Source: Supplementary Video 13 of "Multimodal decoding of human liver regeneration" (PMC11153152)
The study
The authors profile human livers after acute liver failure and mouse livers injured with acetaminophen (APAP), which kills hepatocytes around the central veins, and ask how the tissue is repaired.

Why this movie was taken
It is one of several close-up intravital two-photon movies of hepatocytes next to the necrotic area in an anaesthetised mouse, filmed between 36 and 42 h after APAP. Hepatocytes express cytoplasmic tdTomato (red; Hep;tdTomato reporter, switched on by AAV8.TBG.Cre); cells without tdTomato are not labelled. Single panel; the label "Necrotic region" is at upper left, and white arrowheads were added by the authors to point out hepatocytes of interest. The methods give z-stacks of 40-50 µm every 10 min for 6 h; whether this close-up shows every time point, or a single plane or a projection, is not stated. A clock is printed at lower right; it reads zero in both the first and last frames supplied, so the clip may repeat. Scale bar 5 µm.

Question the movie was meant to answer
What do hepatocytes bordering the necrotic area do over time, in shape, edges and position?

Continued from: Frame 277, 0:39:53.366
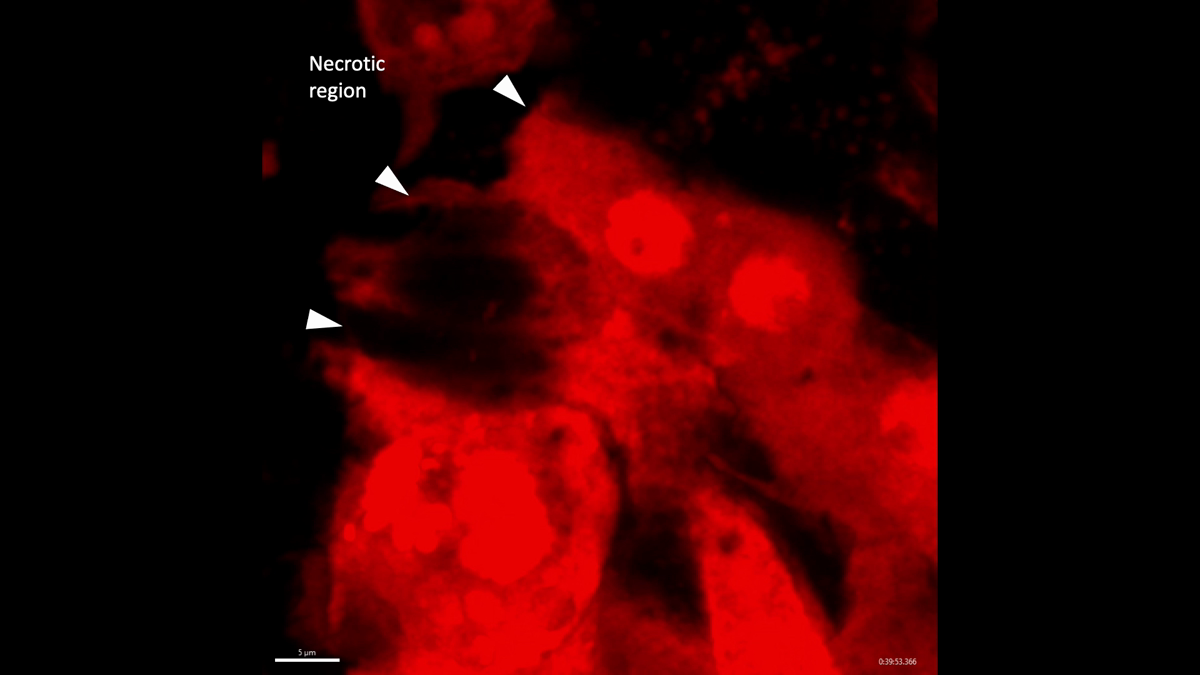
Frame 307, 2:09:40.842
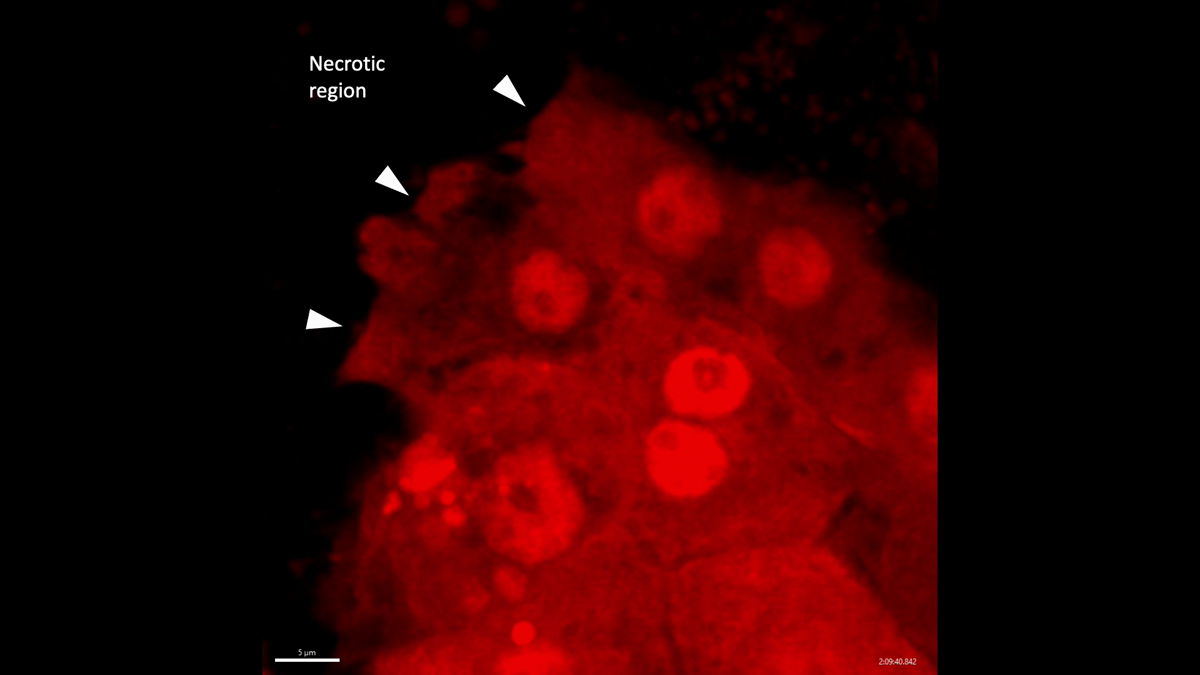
The border hepatocytes keep a joined, polygonal layout while only their necrotic-side margin stays active. Once the imaged position settles after about 1:10, nuclei move only slowly and together, and narrow dark seams outline the cell with the paired nuclei on its deeper sides. These seams could be bile canaliculi or intercellular clefts, and they suggest that cells behind the edge keep organised contacts.

At the edge, the thin arch beside the tapered cell becomes a rounded lobe by 2:10, leaving a gap and a short spike on the tapered cell. The spike may be a retraction fibre from a broken bridge.

Along the tapered cell's opposite flank, a labelled fragment about 3-4 µm long changes shape from 1:20 and is gone by 2:10 while nearby nuclei hold nearly still. It is possibly debris, or cargo in an unlabelled phagocyte.

The lower hepatocyte's nucleus, about 8-9 µm long against about 6 µm for most neighbours, may be of higher ploidy, common in hepatocytes; up to 90% of adult rodent hepatocytes are polyploid (PMC8534039).

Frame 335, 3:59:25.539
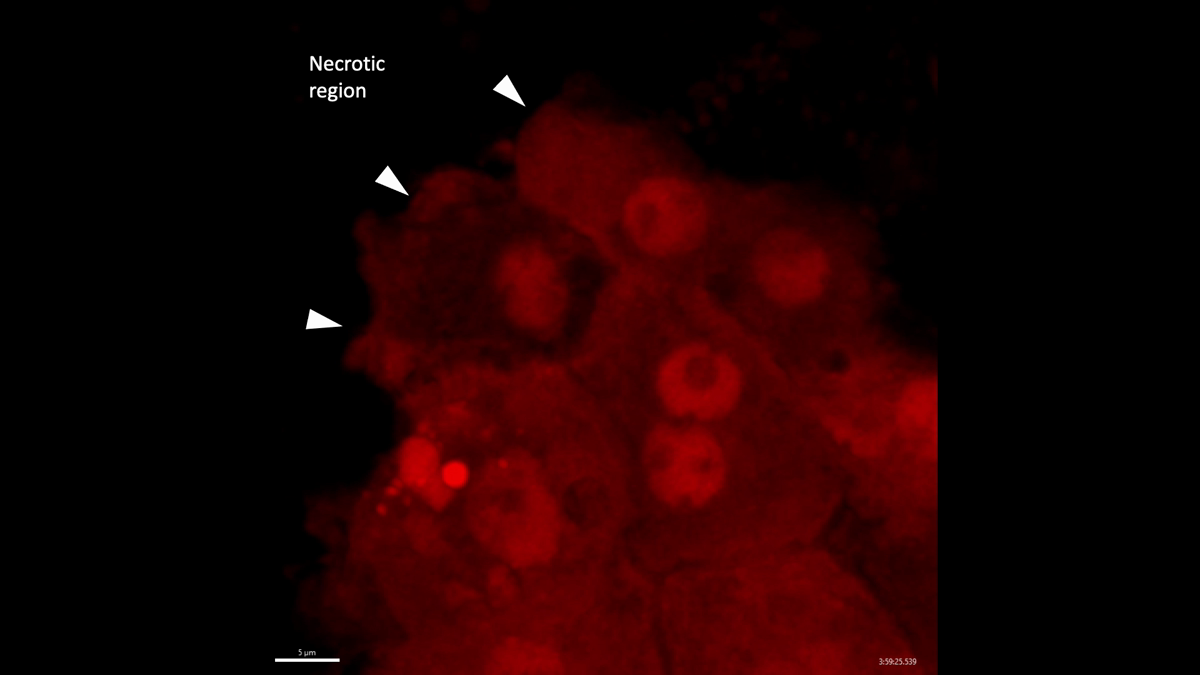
The edge hepatocyte remodels its margin without gaining ground: its lobes smooth out and its lowest corner draws back. Cytoplasm in front of its nucleus carries about half the tdTomato signal of the cells behind, but that ratio is the same at 2:10 and 3:59. The difference is therefore a standing one, from a thinner cell or lower reporter content, and not evidence that the cell flattens during this time.

A dim, ragged labelled fringe lies along the lower hepatocyte's necrotic-side flank throughout, so it is an existing edge, not a new protrusion.

In the lower hepatocyte, a 2 µm bright body deep to the nucleus is in view at 2:10 and 2:30 but not at 2:20 or 2:40, so it flickers through focus. Another of similar size separates from the bright mass on the necrotic side between 2:10 and 2:40. Both are visible at 2:30, so they are two bodies, and no vesicle crossed the cell.

The paired nuclei keep their spacing, so the cells behind the edge stay settled.

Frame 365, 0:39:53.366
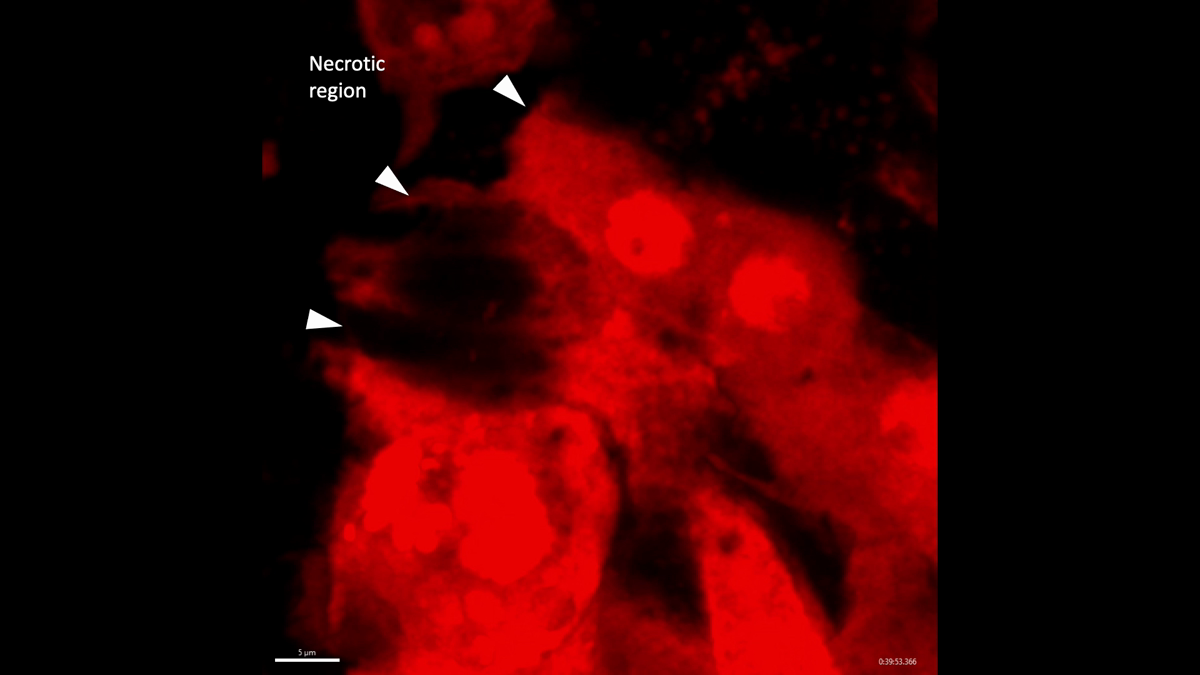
The border hepatocytes end the recording (3:59-4:39) with nuclei in place but not with a quiet margin. The edge cell's front withdraws between two points, opening a notch about 4 µm deep by 4:39 and leaving a thin process standing at its side, as retracting edges often do. In the lower hepatocyte, the angular extension of the oval bright body dims by 4:39, while its round neighbour is unchanged. It may be compacting, though a small focal shift could do the same.

The clip then restarts. Dim labelled material already fringes the lower hepatocyte's necrotic-side flank by 0:20-0:40.

At 0:00 that cell carries a row of round dark inclusions facing the channel, which look like lipid droplets or vacuoles. Regenerating hepatocytes accumulate lipid transiently after partial hepatectomy in mice (PMC11842221), but no lipid marker tests that here. Fine puncta in the round space resemble those scattered beyond the tapered cell, weakly supporting dead-cell debris there, although an unlabelled living cell with autofluorescent granules remains possible.

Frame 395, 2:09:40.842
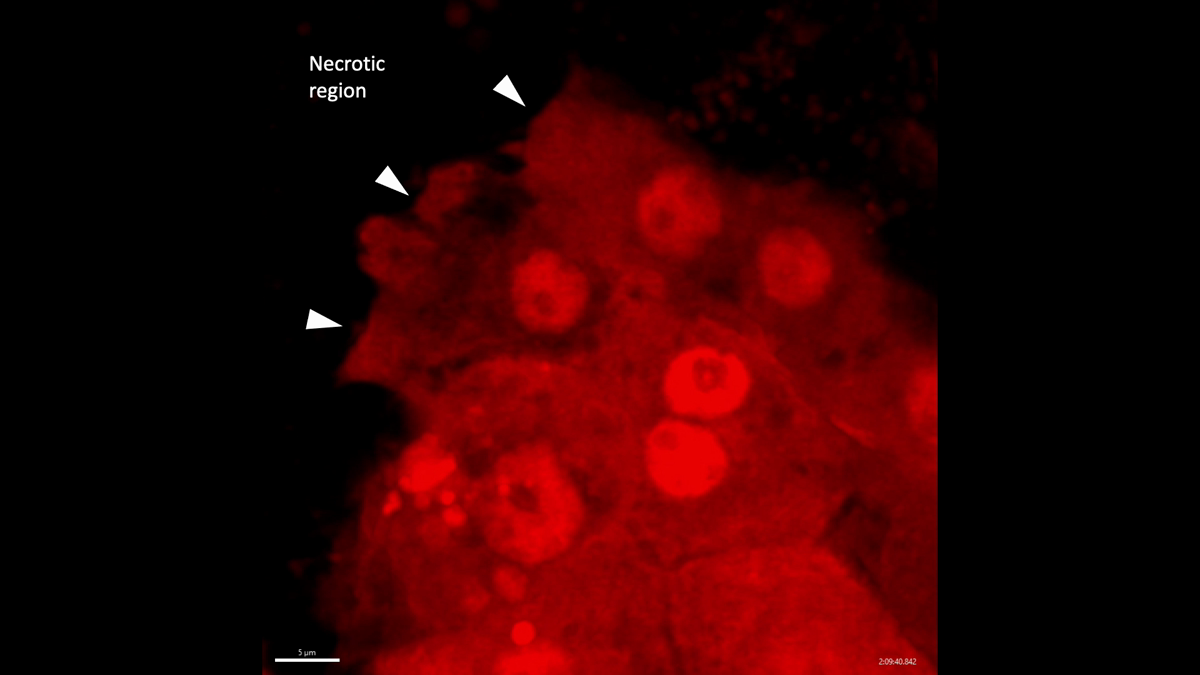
The lower hepatocyte rearranges a cluster of bright bodies beside its nucleus while the tissue around it holds still. After the positional jump before 1:20, that nucleus stays put, yet the mass's arm thickens by 1:40, then thins and leaves two or three separate bodies by 2:10. Bodies of about 1 µm also change their grouping on the necrotic side, and one sits against or over the nuclear rim from 1:40. Fading saturation cannot explain the regrouping, so vesicles are probably moving or splitting, although focal drift may add to it. The "stable" compartment I proposed therefore applies only to the last part of the recording. Autophagy rises after APAP in other studies, so autolysosomes are one candidate.

Nuclei visible from 1:20 stay intact around dark nucleoli, with none breaking down, so no border hepatocyte visibly enters mitosis; the edge lobes reshape without cell division.

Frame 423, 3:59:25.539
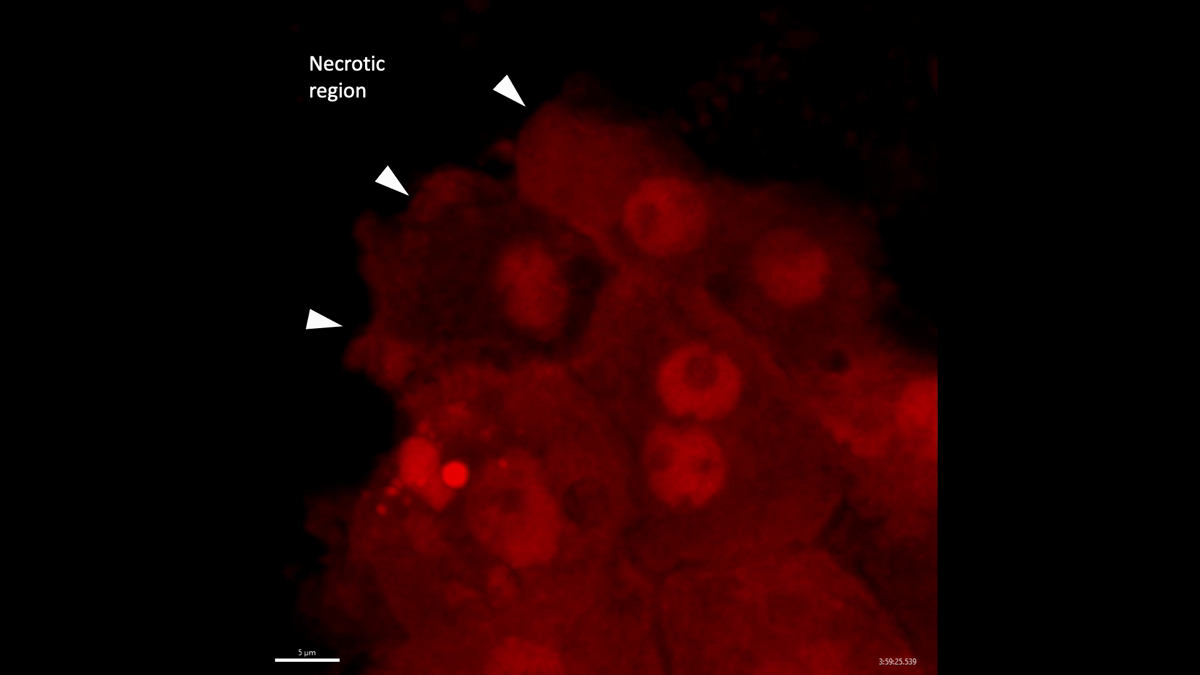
The front-row hepatocytes' nuclei ease slightly toward the necrotic area without their edges advancing, possibly as the border stretches or individual cells reshape. Relative to the tissue behind, the edge hepatocyte's nucleus, the lower hepatocyte's nucleus and the tapered cell's nearest nucleus each shift about 1 µm by 3:59, the paired nuclei half that or less, while the tapered tip fades. Uneven tissue deformation could do the same, so this is not evidence for migration.

From 3:20 a sharp boundary separates the tapered hepatocyte from the edge hepatocyte, confirming two cells in contact rather than one continuous sheet. The lower of the paired nuclei changes its pattern of dark nucleoli while its partner keeps one large nucleolus, so it has probably rotated or tilted through focus.

The hepatocyte farthest from the border, beyond the paired nuclei, loses little signal after 2:10 while the cell with paired nuclei loses almost half, so by 3:30 it stands out as a bright wedge against its neighbour. Uniform bleaching cannot explain that; brighter cytoplasm of this cell probably moves into the imaged plane.

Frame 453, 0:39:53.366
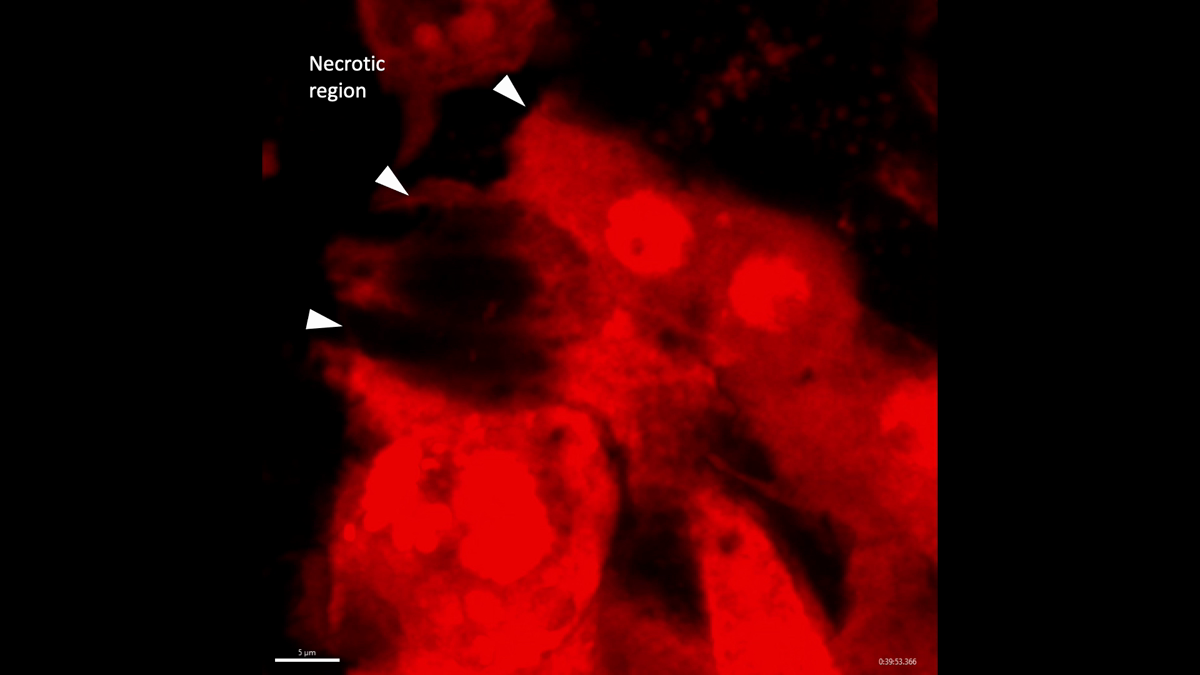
The border hepatocytes' nuclei stay in place from 3:59 to 4:39 and the necrotic-side edge does not advance; at one point of the edge cell's front it retreats. The hepatocyte farthest from the border keeps almost the same brightness throughout, about 1.8 times that of the cell with paired nuclei, so it shows neither reporter loss nor recovery.

After the restart, the early displacement proves not to be a rigid shift. Between 0:00 and 0:20 the tailed body moves about 5 µm, while the rear nucleus of the tapered region moves about 6 µm. The two nuclei of the tapered region keep about 10 µm apart, but the line joining them turns by roughly 8-10°. The tissue probably tilted, rotated or stretched, perhaps with breathing or settling; the tapered cell's changed angle is therefore no evidence of steering toward the wound.

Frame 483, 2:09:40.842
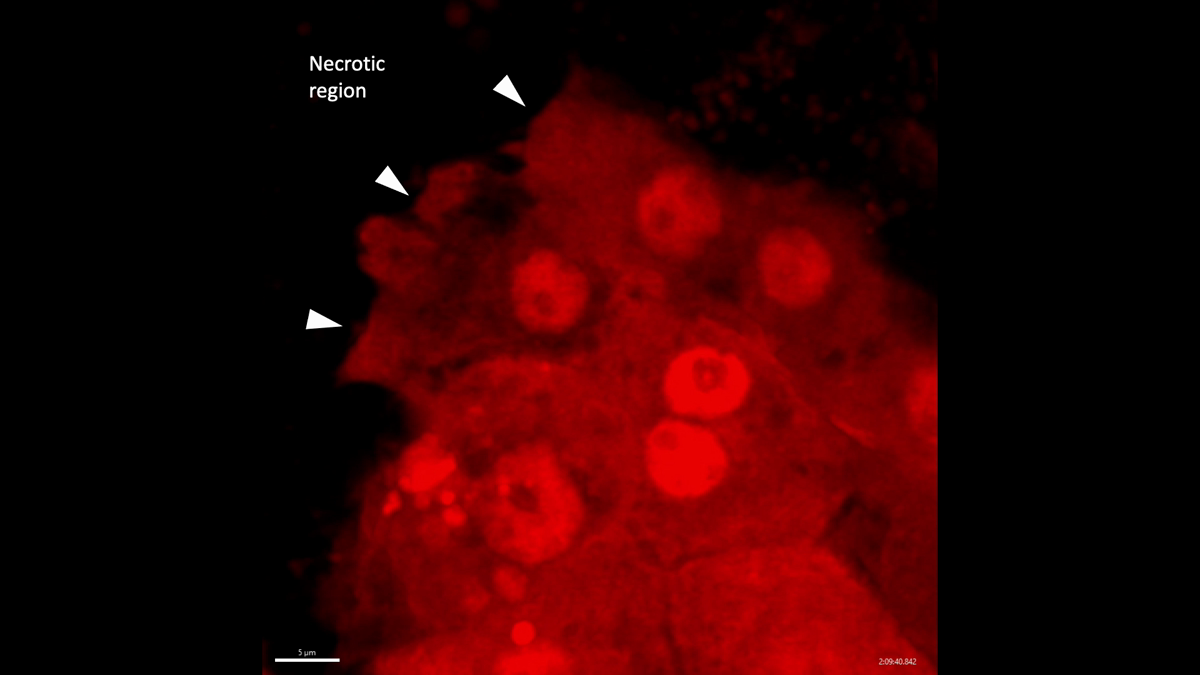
The lower hepatocyte keeps a small vacuole-like compartment through the apparent transformation of its surroundings. A dark pocket about 2 µm wide lies between its bright mass and nucleus before the positional jump and remains recognisable at 2:10. About three bodies of 1 µm line its outer rim at 0:50; a pair is still there at 1:40 and 2:00, then fades from view. This could be an autophagic or lysosomal cluster around a vacuole, although the pocket may be plain cytoplasm framed by vesicles.

The continuity also limits the depth shift I proposed: this nucleus and both nuclei of the tapered region stay in section, so the plane probably moved by less than a nuclear diameter, about 6-9 µm. The cell that appears in the round space must therefore have lain very close by, unless it spread in between 0:50 and 1:20.

From 1:20, its compact edge knob broadens into paired lobes while its nucleus barely moves, again reshaping without advance.

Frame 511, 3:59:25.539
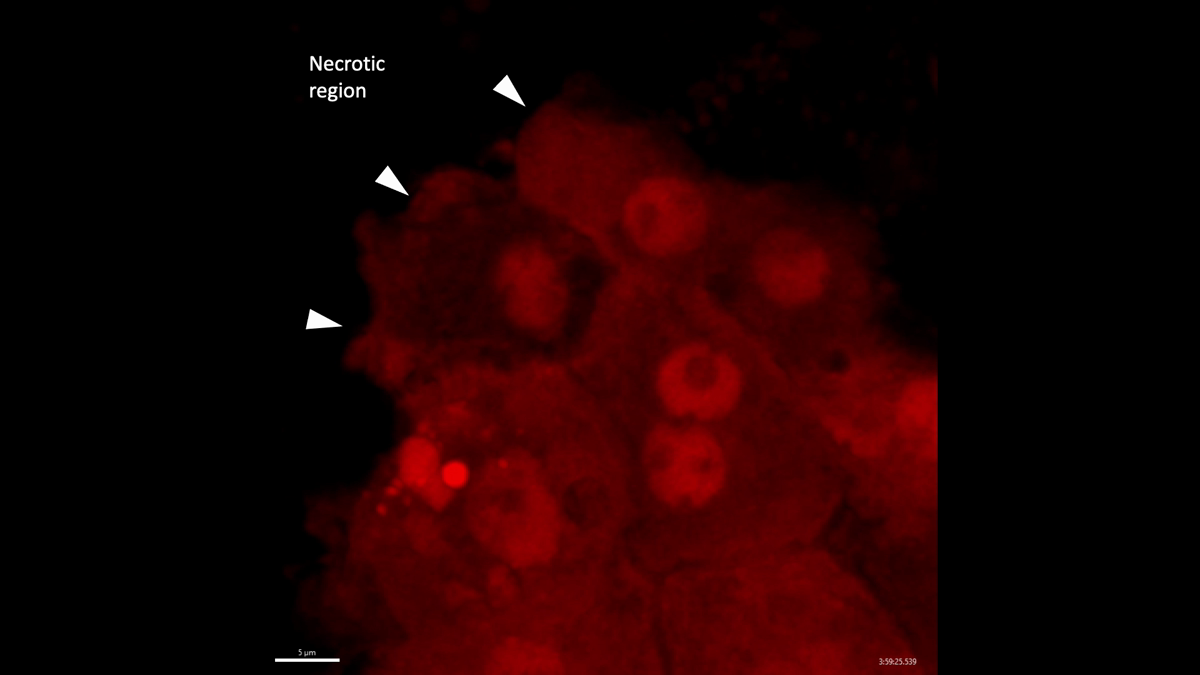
The hepatocytes keep distinct boundaries as the front row reshapes. By 2:40 a curved seam separates the lower hepatocyte from the cell with paired nuclei, and it is still traceable at 3:30, which suggests that this contact holds. Beyond the paired nuclei, a dark pocket about 2 µm wide at the seam bordering the tapered region is sharpest around 2:50-3:00, then largely loses contrast by 3:39 as bright cytoplasm of the farther hepatocyte appears beside it. It could be a bile canaliculus cut across, which would mean cells just behind the wound keep apical polarity, although a vacuole would look similar.

Inside the lower hepatocyte, the round bright body keeps its place beside the nucleus but becomes oval and lumpy between 2:50 and 3:30, then round again by 3:59. This suggests a deformable vesicle, perhaps contacting its oval neighbour, though tissue motion during scanning could distort it. Two small puncta at the nuclear rim separate from about 1 to 2 µm by 2:50 and then hold, so vesicle movement is brief and local. The front again gains no clear ground.

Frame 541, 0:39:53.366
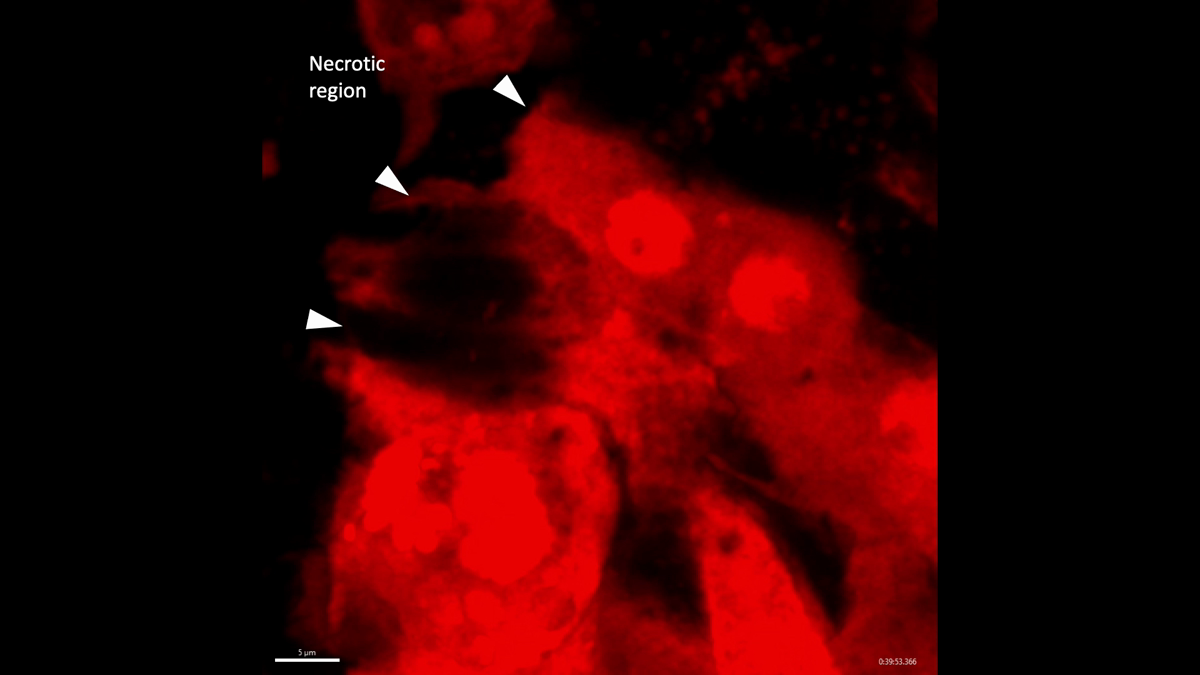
The border hepatocytes finish the recording (3:59-4:39) with nuclei within about a micrometre of their places, while the edge cell's front pulls back into a notch rather than gaining ground. The round bright body changes shape briefly at 4:09 and recovers, so it shows no lasting remodelling.

After the restart, the hepatocytes already leave a clue to what later occupies both dark areas. At 0:00 a ragged tdTomato-positive bridge, about 3 µm wide, separates the round space from the channel; by 0:40 labelled cytoplasm extends from it into both sides. The bridge is probably the rim of a hepatocyte lying mostly above or below the plane, which fits refocusing better than two separate protrusions, although spreading from it cannot be excluded.

The channel is about 7 µm wide at first, close to the usual calibre of a sinusoid. Thin labelled strands in it at 0:20, one still visible at 0:40, could be hepatocyte processes or a membrane fold cut edge-on; without an endothelial or blood marker, a widened intercellular gap remains possible.

